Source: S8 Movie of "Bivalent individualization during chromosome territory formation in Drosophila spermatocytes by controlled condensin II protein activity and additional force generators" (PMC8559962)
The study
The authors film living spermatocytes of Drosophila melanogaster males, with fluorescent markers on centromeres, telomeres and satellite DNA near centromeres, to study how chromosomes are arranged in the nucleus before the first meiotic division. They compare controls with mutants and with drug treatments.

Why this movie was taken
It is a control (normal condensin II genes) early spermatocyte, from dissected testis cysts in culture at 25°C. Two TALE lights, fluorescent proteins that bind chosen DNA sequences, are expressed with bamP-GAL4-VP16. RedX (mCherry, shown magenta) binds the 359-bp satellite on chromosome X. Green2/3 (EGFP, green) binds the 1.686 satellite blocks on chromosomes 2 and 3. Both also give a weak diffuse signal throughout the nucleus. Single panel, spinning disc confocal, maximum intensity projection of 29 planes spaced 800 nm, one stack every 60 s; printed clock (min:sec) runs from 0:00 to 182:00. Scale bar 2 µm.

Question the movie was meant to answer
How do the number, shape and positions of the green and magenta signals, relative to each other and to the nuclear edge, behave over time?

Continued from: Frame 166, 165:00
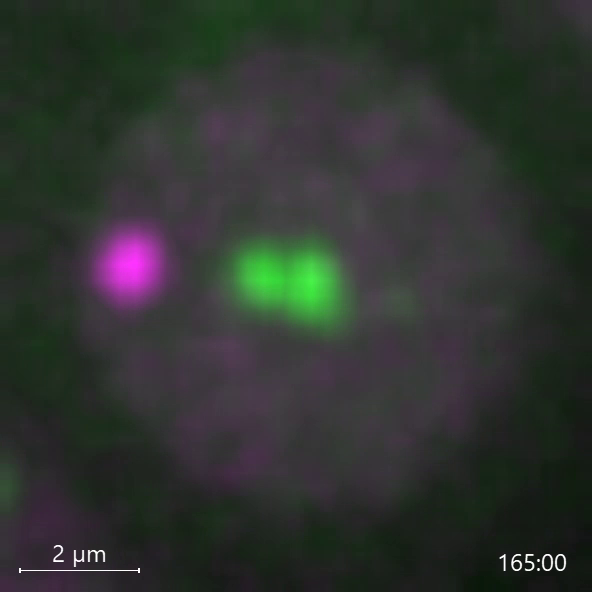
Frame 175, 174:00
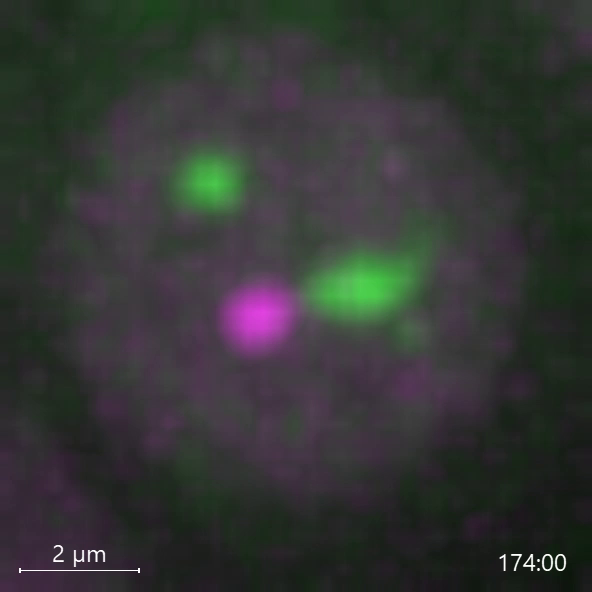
The autosomal satellites now come apart into two separate bodies, the first real sign of territory separation in this nucleus. The linked Green2/3 lobes move from about 0.9 µm apart to 1.2 µm at 166:00, 2.5 µm at 168:00 and just over 3 µm by 170:00, then hold that distance. A thin strand still spans the gap at 170:00, faintest beside the smaller body. By 171:00 it no longer reaches that body, and its stub shortens into the larger one, as if a stretched satellite tether had given way and recoiled. Thinning below detection could look similar.

The simplest reading is that the chromosome 2 and 3 bivalents are separating; homolog splitting is not excluded. In other work condensin II is needed to free bivalents from one another, but residual heterochromatin clusters still stretch without it, so additional dispersive forces probably do part of the pulling (PMC9359577). The larger body keeps a tail and the faint minor spot.

RedX moves from near the rim at 166:00 over the smaller lobe and into the projected centre by 168:00, just as the lobes part. Rolling could therefore exaggerate the early spread, but not explain the strand's loss. RedX then drifts outward by 171:00 and comes back, passing close to the smaller body at 173:00. The X remains a separate focus, so these passes are probably line-of-sight approaches.

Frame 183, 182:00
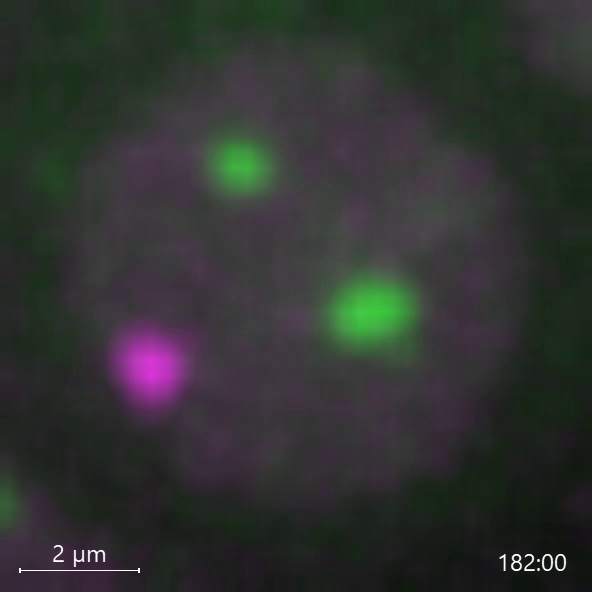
The autosomal satellites stay in two separate bodies for the last eight minutes, so the break near 171:00 was not another brief opening. The Green2/3 bodies remain 3.1–3.5 µm apart with no visible strand, while the line between them rocks about 40° one way by 177:00 and some 55° back. Separation that holds through this turning is hard to explain by viewing angle alone.

The larger body's tail becomes a blunt lobe at 177:00, and then the body shortens into a compact oval by 181:00. It may be relaxing once free of tension, although tilting in depth could contribute. RedX passes about 1.0 µm from the smaller body at 175:00, then stays well inside the outline until a fast last-minute step takes it near the rim, again without associating.

By 182:00 the X and two autosomal bodies form a triangle 3.2–3.8 µm on a side. This fits chromosome 2, chromosome 3 and X territories, with homologs still paired, and recalls the near-equilateral spacing of territories in mature spermatocytes (PMC10942038), but one shared autosomal marker cannot confirm those identities. Each autosomal body now lies off the projected nuclear centre, on opposite sides, about halfway to the rim. Neither touches the projected rim, so their envelope attachment remains unproven.

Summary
Before meiosis I, fly spermatocytes sort homolog pairs into separate nuclear territories. In other work this depends on condensin II, together with additional dispersive forces (PMC9359577). Here the chromosome set turned irregularly for three hours, with pauses, bursts and reversals, probably because of intermittent cytoskeletal pulling, although cell rolling could contribute. The X satellite stayed a single RedX focus. For most of the movie it followed the nuclear rim, with repeated excursions over the projected nuclear face (46:00–58:00, 80:00–87:00, 90:00–100:00, 116:00–134:00, 159:00–165:00), and after 166:00 it lay mostly inside the outline. It never associated lastingly with the autosomes.

The Green2/3 satellites of chromosomes 2 and 3 began as one cluster near the projected nuclear centre. The cluster bent, grew tails, lengthened at 97:00 and forked near 142:00, behaving as a flexible set of linked blocks. From 148:00 it showed two lobes, which spread from about 0.9 µm apart at 165:00 to just over 3 µm by 170:00. A thin strand between them was lost by 171:00, and two bodies remained apart until 182:00. Probably two bivalents separated, with homologs still paired.

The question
This movie answers the question partly. The number of signals is clear: Green2/3 goes from one cluster (0:00, 88:00) to two linked lobes (148:00–165:00) and then two bodies (171:00–182:00), besides a faint minor spot, while RedX stays single. Shape is fairly clear: the autosomal cluster is deformable, and the X is round to oval. Relative positions are clear in projection: the X is already apart at 0:00, and by 182:00 three foci lie 3.2–3.8 µm apart. Position relative to the nuclear edge is less certain. The X is often at or near the rim. The autosomal cluster is interior, and its two products end about halfway between centre and rim, but projection hides depth. One marker also cannot distinguish chromosome 2 from 3.

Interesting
1. The chromosomes turn unsteadily, sometimes by about 130° in six minutes. Such motion could pull on linked chromosomes and help to separate them. In other work, microtubule motors and a SUN/KASH linker move chromosomes during earlier homolog pairing in fly males (PMC10942038). I am fairly confident of the turning, but its role is a guess. Depolymerising microtubules or depleting dynein or LINC-complex proteins, with envelope and cell-outline markers, would test cause and effect.

2. A thin Green2/3 strand joins the separating bodies from 167:00 to 170:00, then retracts into the larger one. Non-homologous satellites may be physically tethered and resolved under tension. In the same study's films of Cap-H2 mutants, the cluster in one cell stretches but stays joined, and in another it splits into bodies that keep coming back together. Pulling may therefore continue without normal condensin II while clean release fails. I am moderately confident, because the strand could have thinned below detection and each film shows one cell. Faster three-dimensional imaging, laser cutting of the strand, and condensin II or topoisomerase II depletion would help.

3. The X often lies at the envelope while the autosomal satellites stay interior, even after separating. Chromosomes may differ in how they attach, or autosomes may attach through other regions. I am moderately confident of the difference before 166:00 and less so afterwards, when the X too lies inside the projected outline. I am not confident of its cause. A lamin marker, depth-resolved tracking and separate chromosome 2 and 3 labels would test it.

